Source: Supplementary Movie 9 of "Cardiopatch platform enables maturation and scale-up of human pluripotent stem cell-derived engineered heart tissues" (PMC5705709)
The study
The authors grow square sheets of engineered heart tissue ("cardiopatches") from cardiomyocytes derived from human induced pluripotent stem cells in a fibrin-based hydrogel held by a nylon frame, and test their properties in culture and after implantation in animals.

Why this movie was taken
It is part of the test of patch function in a living host. Patches (7 × 7 mm, 0.5 million cells, 3 weeks in culture) were placed in dorsal skinfold window chambers of nude mice and filmed through the glass window, under isoflurane anaesthesia, 2 weeks after implantation. Cardiomyocytes carry the calcium sensor GCaMP6 under the muscle promoter MHCK7 (brighter when calcium rises). The view is a single greyscale fluorescence panel; no electrical stimulation is described. The methods give 20 ms and 16 µm resolution for this imaging, but the playback speed and the real time between movie frames are not stated. The caption gives a 1 mm scale bar, but none is seen in the first and last frames, which carry no labels or clock.

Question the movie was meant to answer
Does the calcium signal in the implanted patch change over time, and if so, where and in what pattern?

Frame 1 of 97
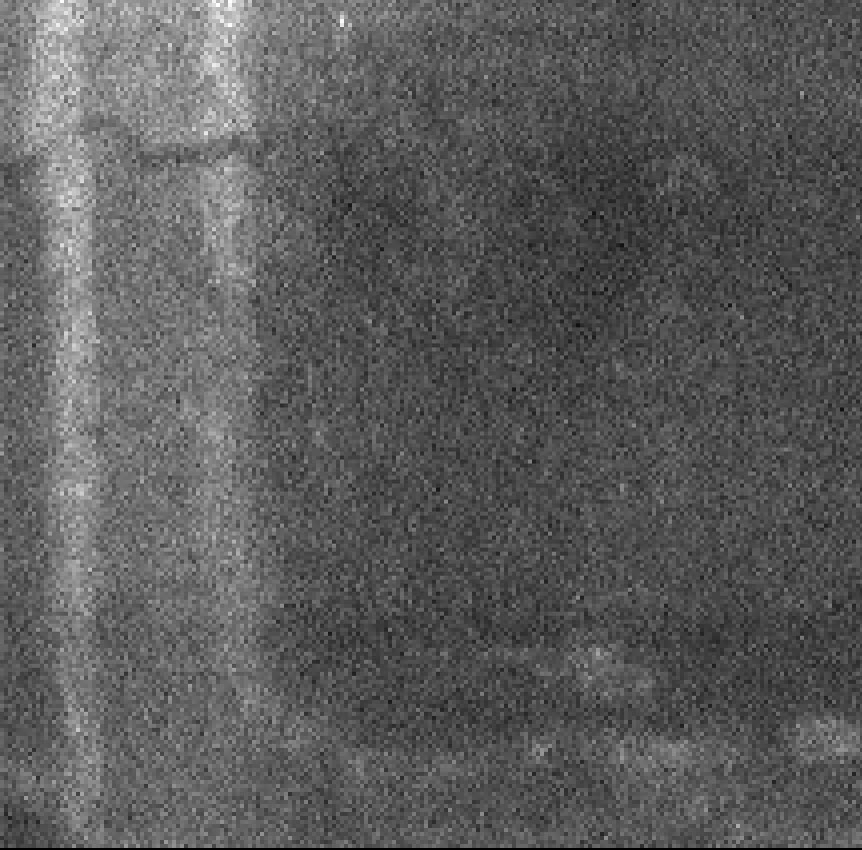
The implant is a sheet of human iPSC-derived cardiomyocytes in a fibrin-based matrix, living for two weeks under a mouse's skin-fold window. In a working cardiomyocyte, an action potential opens L-type calcium channels, the entering calcium triggers further release from the sarcoplasmic reticulum, and contraction follows; SERCA and the sodium-calcium exchanger then clear the calcium. Gap junctions pass the depolarisation to neighbours, so a well-coupled sheet should light up as a travelling wave, whereas isolated survivors should flicker independently. GCaMP6, driven by the muscle promoter MHCK7, reports this in the grafted myocytes and not in host cells. With no pacing described, any activity would have to arise in the graft itself, since the skin site offers no host myocardium to drive it.

At present the patch appears to be at low calcium, probably between beats: the broad area inside the frame is dim and grainy, with no activation front. The two steady-looking bands along one side, and perhaps the patchy brightness along the adjoining edge, are probably nylon frame autofluorescence or tissue attached to it, rather than calcium. The thin dark line crossing the bands may be a host vessel, whose haemoglobin absorbs light. One frame cannot separate resting from silent or dead muscle; only a change over time can.

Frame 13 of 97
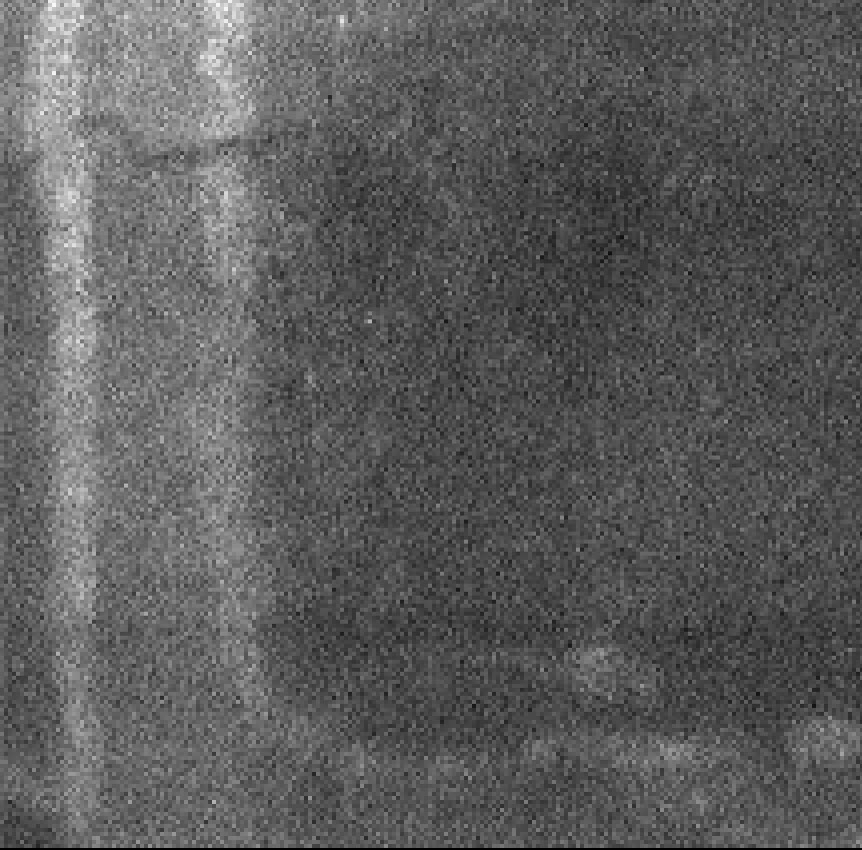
The grafted cardiomyocytes stay at low calcium throughout this interval: GCaMP6 neither rises across the sheet nor flares in any patch beyond frame-to-frame noise, so no detectable calcium transient or wave has occurred. If each movie frame were one 20 ms exposure, the interval would last only about a quarter of a second, which fits easily within the pause between spontaneous beats known from other hiPSC-cardiomyocyte tissues. The real timing is not given, however, so a quiet pause and silent muscle both remain possible. Small, unsynchronised transients in scattered cells could also be lost in the noise.

The bands along the frame side and the patches along the adjoining edge hold their brightness, which supports a static source such as nylon autofluorescence, although myocytes resting at constant calcium would also look steady. The dark line crossing the bands persists too, as expected of a vessel or another fixed absorber.

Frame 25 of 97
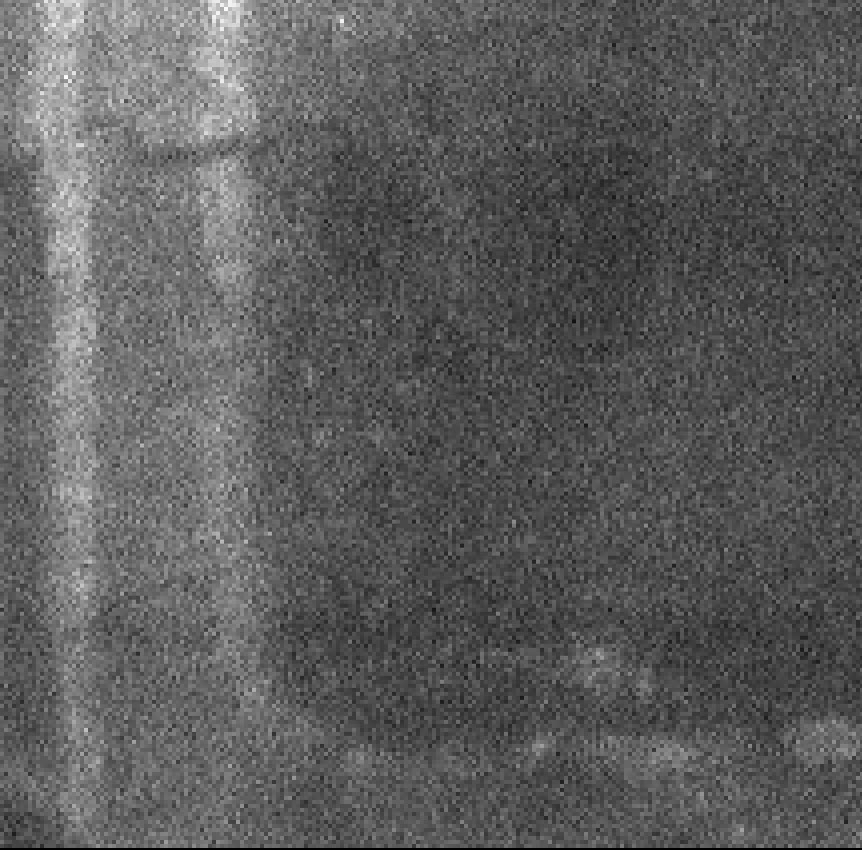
The grafted cardiomyocytes remain at low calcium: GCaMP6 does not rise across the patch, no activation front crosses it, and no local spot brightens beyond the flicker between neighbouring frames. The bright patches near the edge of the sheet and the presumed vessel also stay in place, so there is no visible sign of tissue shortening, although small contractions could escape this resolution and the frame would resist them.

If the movie ran at one 20 ms exposure per frame, the muscle would now have been quiet for about half a second from the start. That is still compatible with the diastolic pause of a slowly self-paced hiPSC-cardiomyocyte tissue, in which pacemaker-like cells would be drifting toward threshold with no calcium signal detectable here. Isoflurane may slow such firing further, but this is a guess. Silent or poorly surviving muscle is not excluded.

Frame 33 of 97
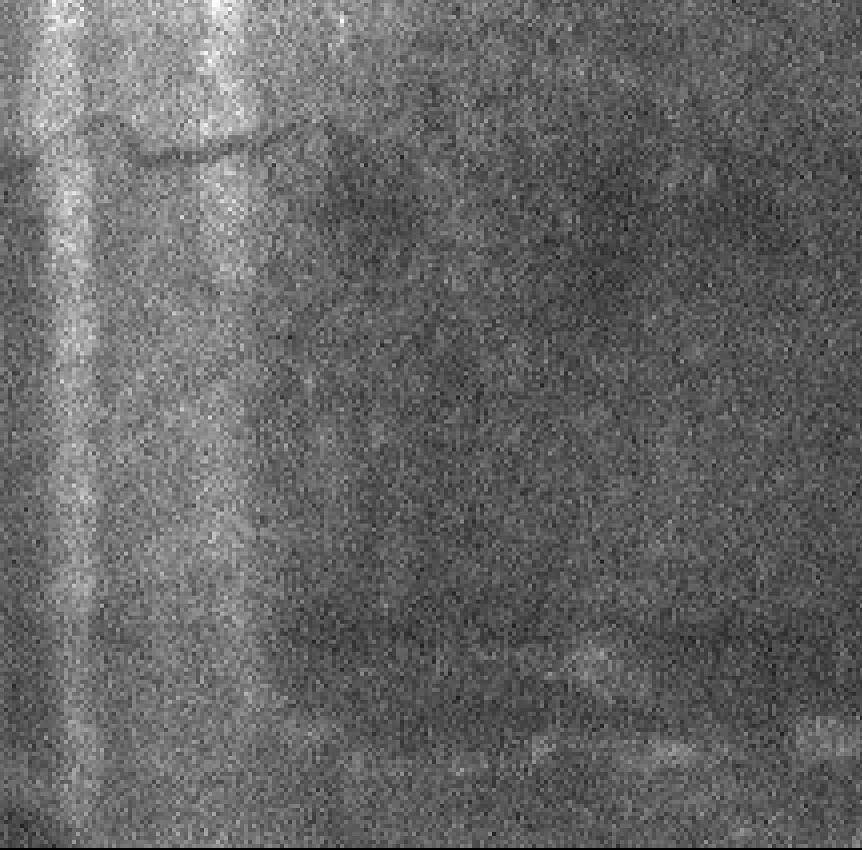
The grafted cardiomyocytes start their first calcium transient of the movie, and the whole visible patch joins in together. GCaMP6 is flat until the second-to-last frame of this interval, when it rises slightly almost everywhere, and the current frame makes the rise plain: about 18% above rest in the sheet near the inner band, 13% in the tissue between the bands and 8% in the dim corner by the patchy edge. No region leads by a whole frame. The strip beyond the presumed vessel, at the end farthest from the patchy edge, has risen only about 8%, so the beat is not seen to begin there.

Near-simultaneous onset is what coupled muscle should show. This group's own cultured patches conduct at about 25 to 30 cm/s, fast enough to cross a few millimetres within one 20 ms frame. Depolarisation probably passes through gap junctions, with L-type calcium entry and sarcoplasmic reticulum release following in each cell, but the wave itself and its origin cannot be resolved.

The brightening between the bands shows that living graft muscle lies there too, so that area is not simply static background. There is no clear shortening yet.

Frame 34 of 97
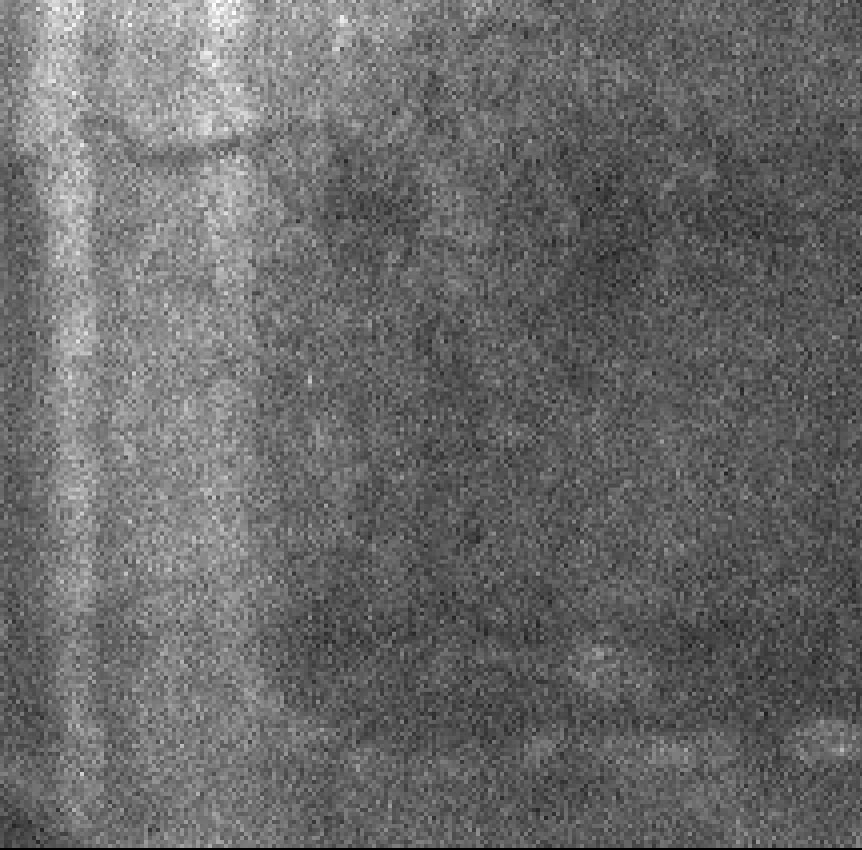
The grafted cardiomyocytes are on the rising phase of the transient, as calcium entry and sarcoplasmic reticulum release continue to outpace clearance. GCaMP6 is now about 20% above rest along most of the strip between the bands, which approaches the inner band in brightness, and about 25% above rest in the sheet beside that band. The middle of the sheet follows at nearly 20%. The corner by the patchy edge has risen by about 10%, so it is taking part with a smaller signal, although glow scattered from neighbouring muscle may contribute. Sparser, deeper or more weakly expressing myocytes would explain a smaller rise that starts at the same time.

The rise persists over the whole patch, so an isolated noisy frame is ruled out and coupled activation is favoured. No front is resolved. The outer band changes little, consistent with a largely static contribution, while the inner band brightens with the muscle that probably overlaps it. No shortening is evident, although contraction normally lags calcium.

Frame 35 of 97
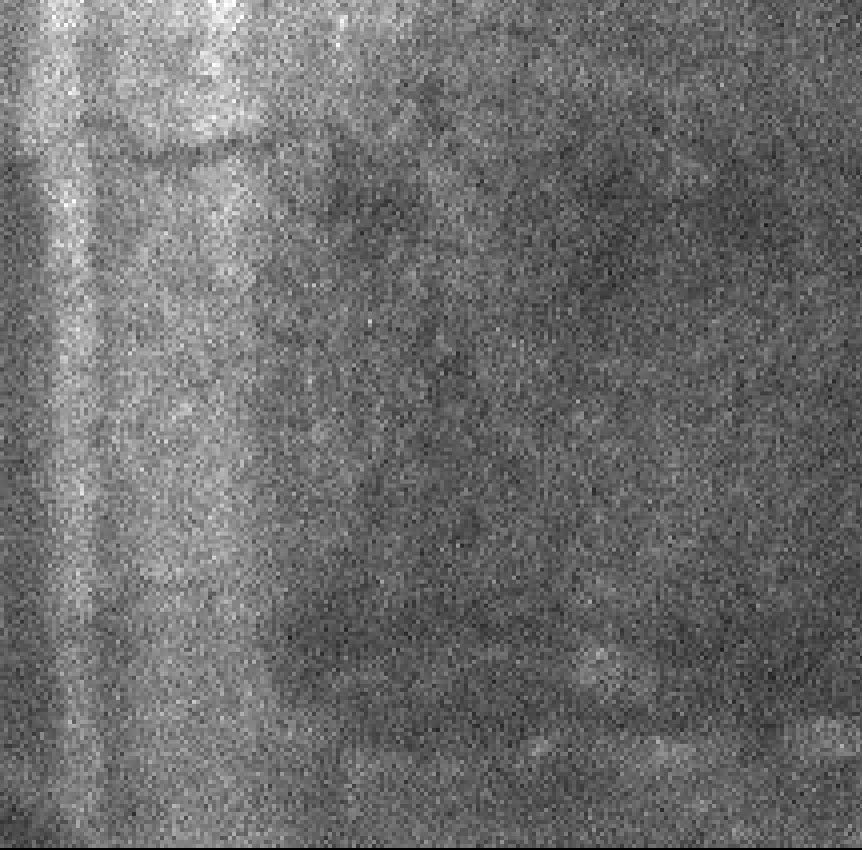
The grafted cardiomyocytes are still gaining calcium across the whole patch, in a somewhat smaller step than the first clear jump, as expected when the initial burst of sarcoplasmic reticulum release gives way to slower supply and SERCA and the sodium-calcium exchanger begin to work against it. GCaMP6 reaches nearly 30% above rest between the bands, where the tissue now nearly merges with the inner band, and about 30% in the neighbouring sheet. The middle of the sheet gains well beyond noise, to about 24%, and the corner by the patchy edge to about 14%.

The strip does not fill in from one end. Its stretch nearer the patchy edge has kept pace from the first frames of the beat, and the part beyond the presumed vessel has gained proportionally less because its resting signal is higher. Differences at this stage therefore reflect how fast and how far each region rises, not a visible moving front. No shortening is visible.

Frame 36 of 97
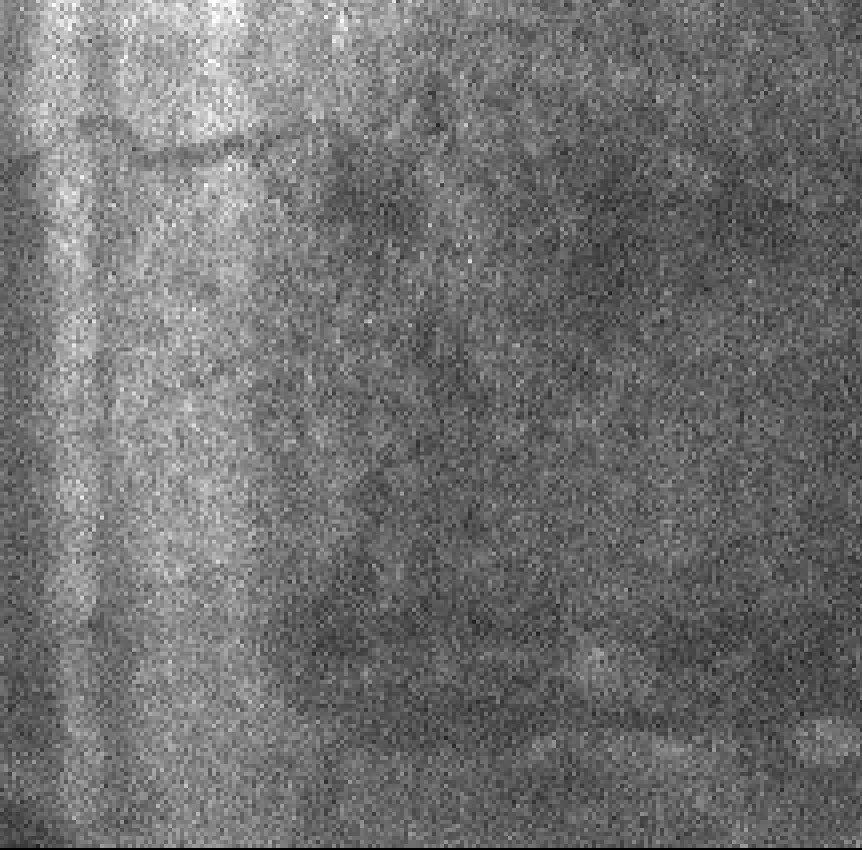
The grafted cardiomyocytes keep gaining calcium, with supply still clearly exceeding removal by SERCA and the sodium-calcium exchanger. GCaMP6 reaches about a third above rest in the strip between the bands, which is now almost as bright as the inner band and blends into it, while a narrow dim line still separates it from the outer band. The sheet just beyond the inner band stands at about 37% above rest and the middle of the sheet at about 29%, both still climbing. The corner by the patchy edge edges up to about 15%.

The strip looks strongest partly because it is brighter at rest; in proportion to its resting signal the sheet beside it has risen at least as much. All regions rise together, so this step again shows no moving front. The strip gains fastest in absolute terms, which hints at quicker calcium release or entry in that muscle.

The presumed vessel holds its course against the brighter muscle, so shortening remains undetected.

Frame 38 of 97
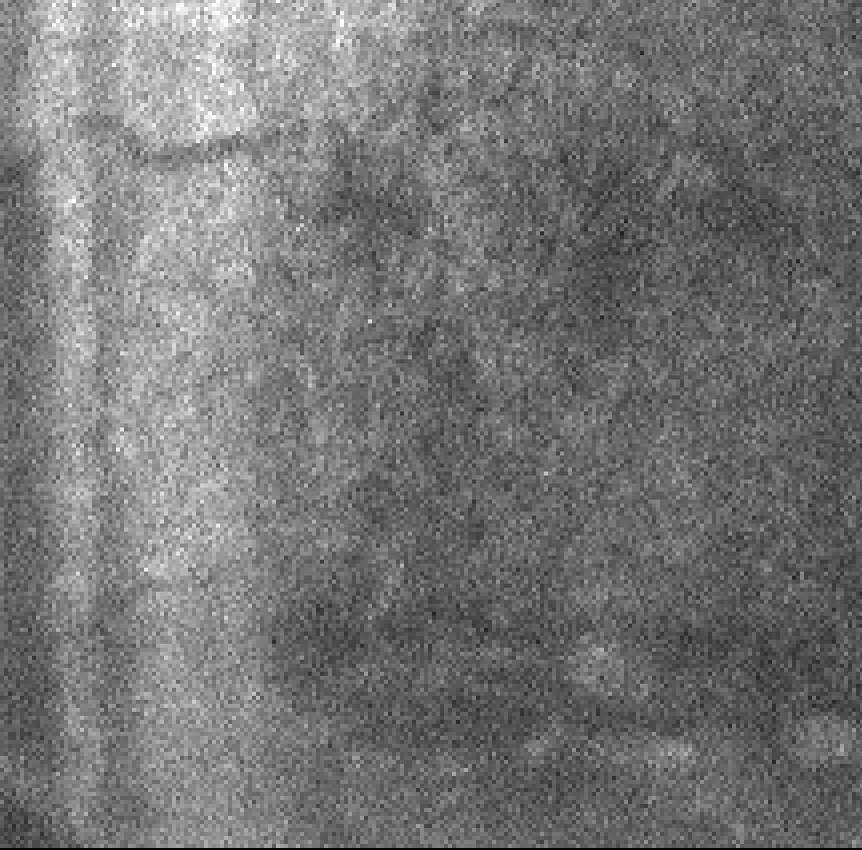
The grafted cardiomyocytes are still in the upper part of the rise, not yet at its top. Over these two frames GCaMP6 climbs from about a third to more than 40% above rest between the bands, and from about 37% to 45% in the sheet beside the inner band. The middle of the sheet gains about as steadily, to 36%, and the corner by the patchy edge reaches about 20%, so all of this muscle is in the same beat. The slope is beginning to ease in the strip, as expected when falling release and growing uptake approach balance.

If each frame were 20 ms, the rise would so far have lasted about 0.14 s, plausible for the slow transients of immature hiPSC-cardiomyocytes in other preparations.

A second faint dark line crosses the strip nearer the patchy edge. It is faintly present in the resting muscle too, so it is probably another fixed absorber such as a vessel, made easier to see by the brighter muscle. The main vessel's course does not shift enough to show contraction.

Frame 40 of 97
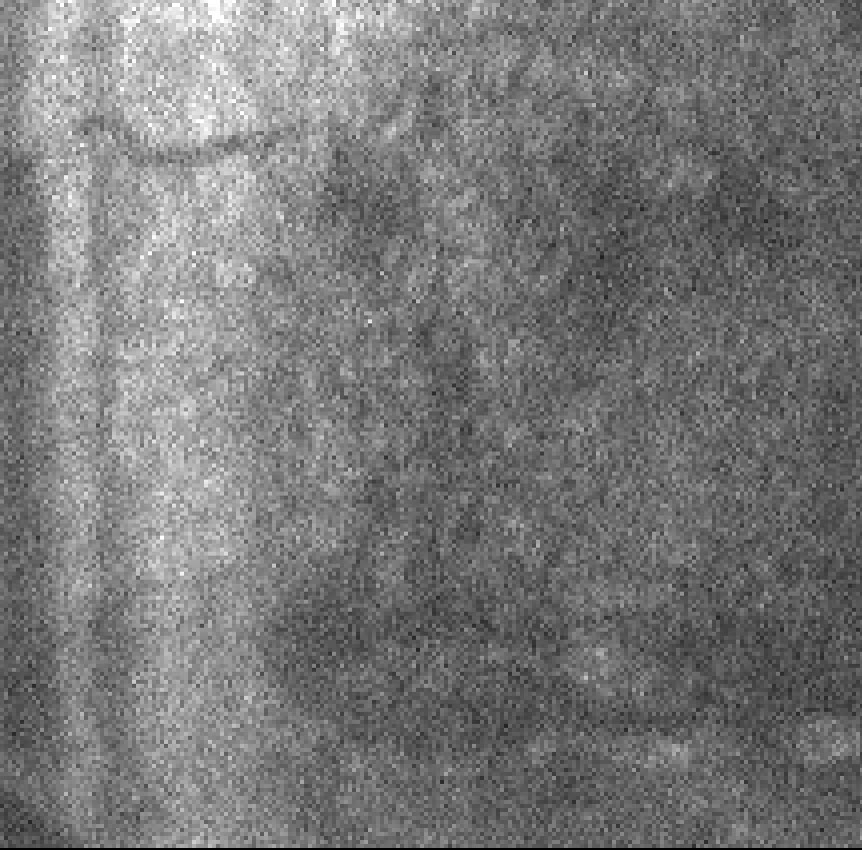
The grafted cardiomyocytes are approaching the crest of the transient, and different parts of the patch reach it at different times. GCaMP6 is flattening in the strip nearer the patchy edge, at about 40% above rest, where supply and clearance of calcium are close to balance. Farther along the strip it still rises, to about 48%. The sheet beyond the inner band goes on climbing without flattening, to just over 50% beside the band and 40% in the middle. The corner by the patchy edge rises to about 22%.

Because all regions started within the same frame or so, the later crest in the sheet points to a slower or longer supply of calcium there, for example a longer action potential or slower sarcoplasmic reticulum release, and not to late arrival of the beat. Sensor lag slows the signal everywhere but would not by itself make one region later than another.

The main presumed vessel keeps its course, so shortening is still undetected. The fainter line across the strip flickers in contrast near the noise without moving.

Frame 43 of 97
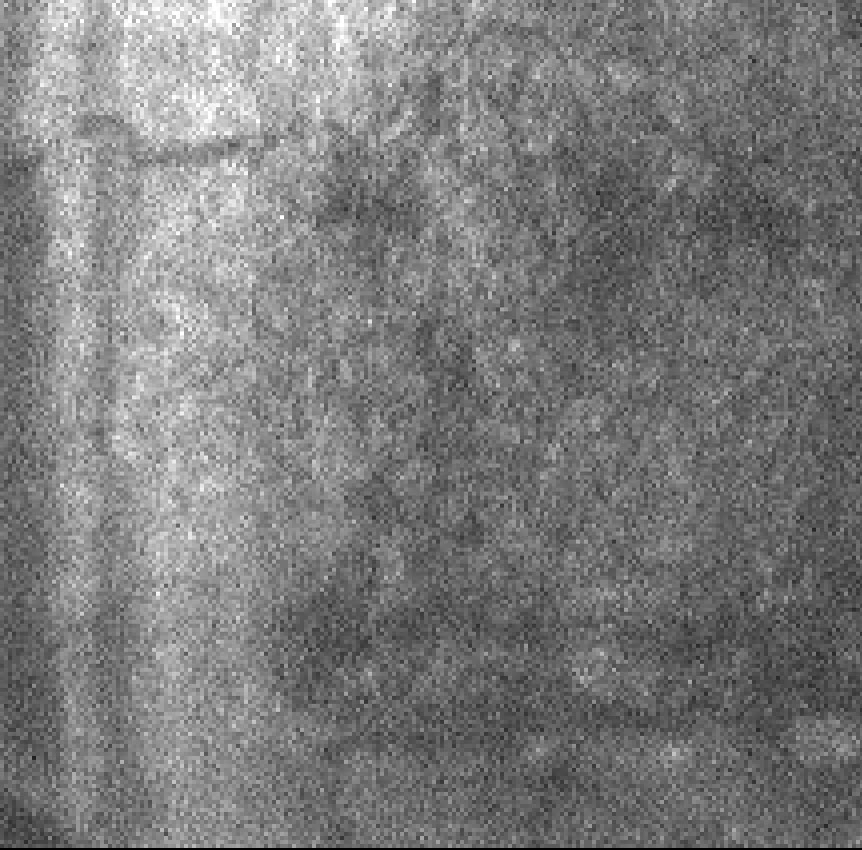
The grafted cardiomyocytes between the bands have reached the crest of the transient, while those in the sheet are still gaining calcium. GCaMP6 in the strip levels off at about 50% above rest over most of its length and about 40% nearer the patchy edge, so supply and clearance are balanced there. In the sheet it rises further, to nearly 60% beside the inner band and about 46% in the middle, so in proportion to rest the sheet has overtaken the strip. The corner by the patchy edge reaches about a quarter above rest.

If frames were 20 ms apart, slightly more than 0.2 s would have passed since onset. A long action potential with prolonged calcium entry, or slow sarcoplasmic reticulum release, could keep the sheet rising after the strip has stopped; fluorescence alone cannot separate them.

The main presumed vessel loses some contrast where it bends beside the outer band, but its course is unchanged and its contrast varies this much at rest, so contraction is not established.

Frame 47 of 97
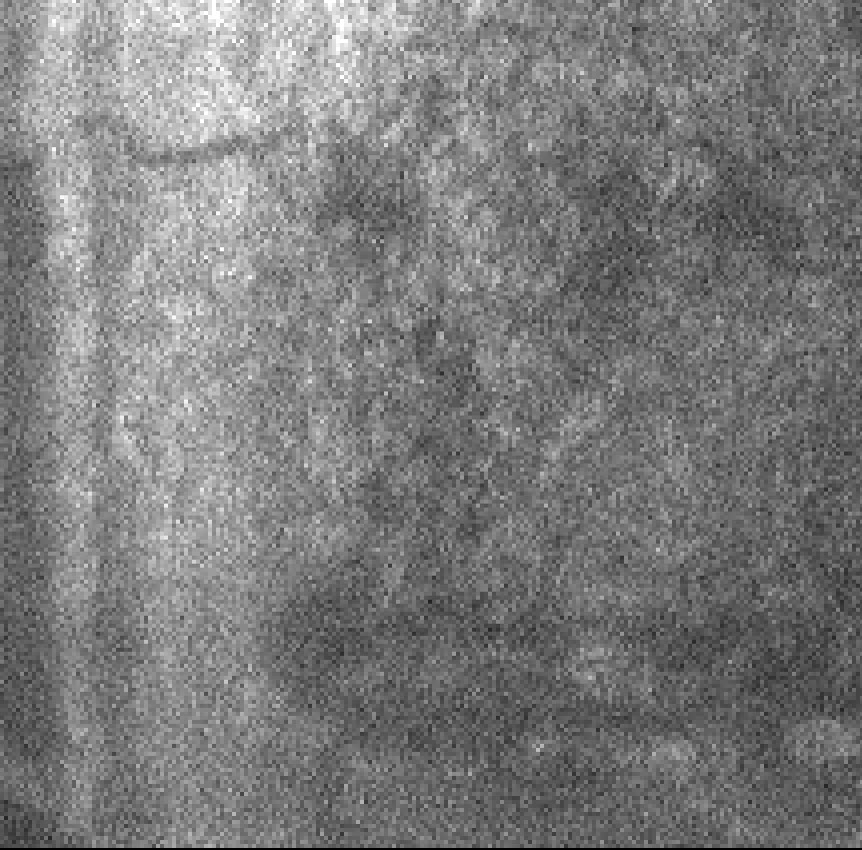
The grafted cardiomyocytes between the bands now leave the crest: SERCA and the sodium-calcium exchanger have begun to remove calcium faster than it is supplied. GCaMP6 loses about a fifth to a quarter of its rise in the part of the strip nearest the patchy edge, and about a tenth farther along and beyond the presumed vessel. The sheet behaves differently. Beside the inner band it is at its crest, about 60% above rest, and in the middle it gains a little more, to about half above rest. The corner by the patchy edge holds level.

The decline therefore starts along the frame side and nearest the patchy edge, while muscle farther into the sheet stays high. As onset was nearly simultaneous, this order reflects how long each region keeps supplying calcium, probably through differences in action potential length or release, more than the order of activation.

The presumed vessel's bend varies in contrast without displacement, so contraction is still undetected.

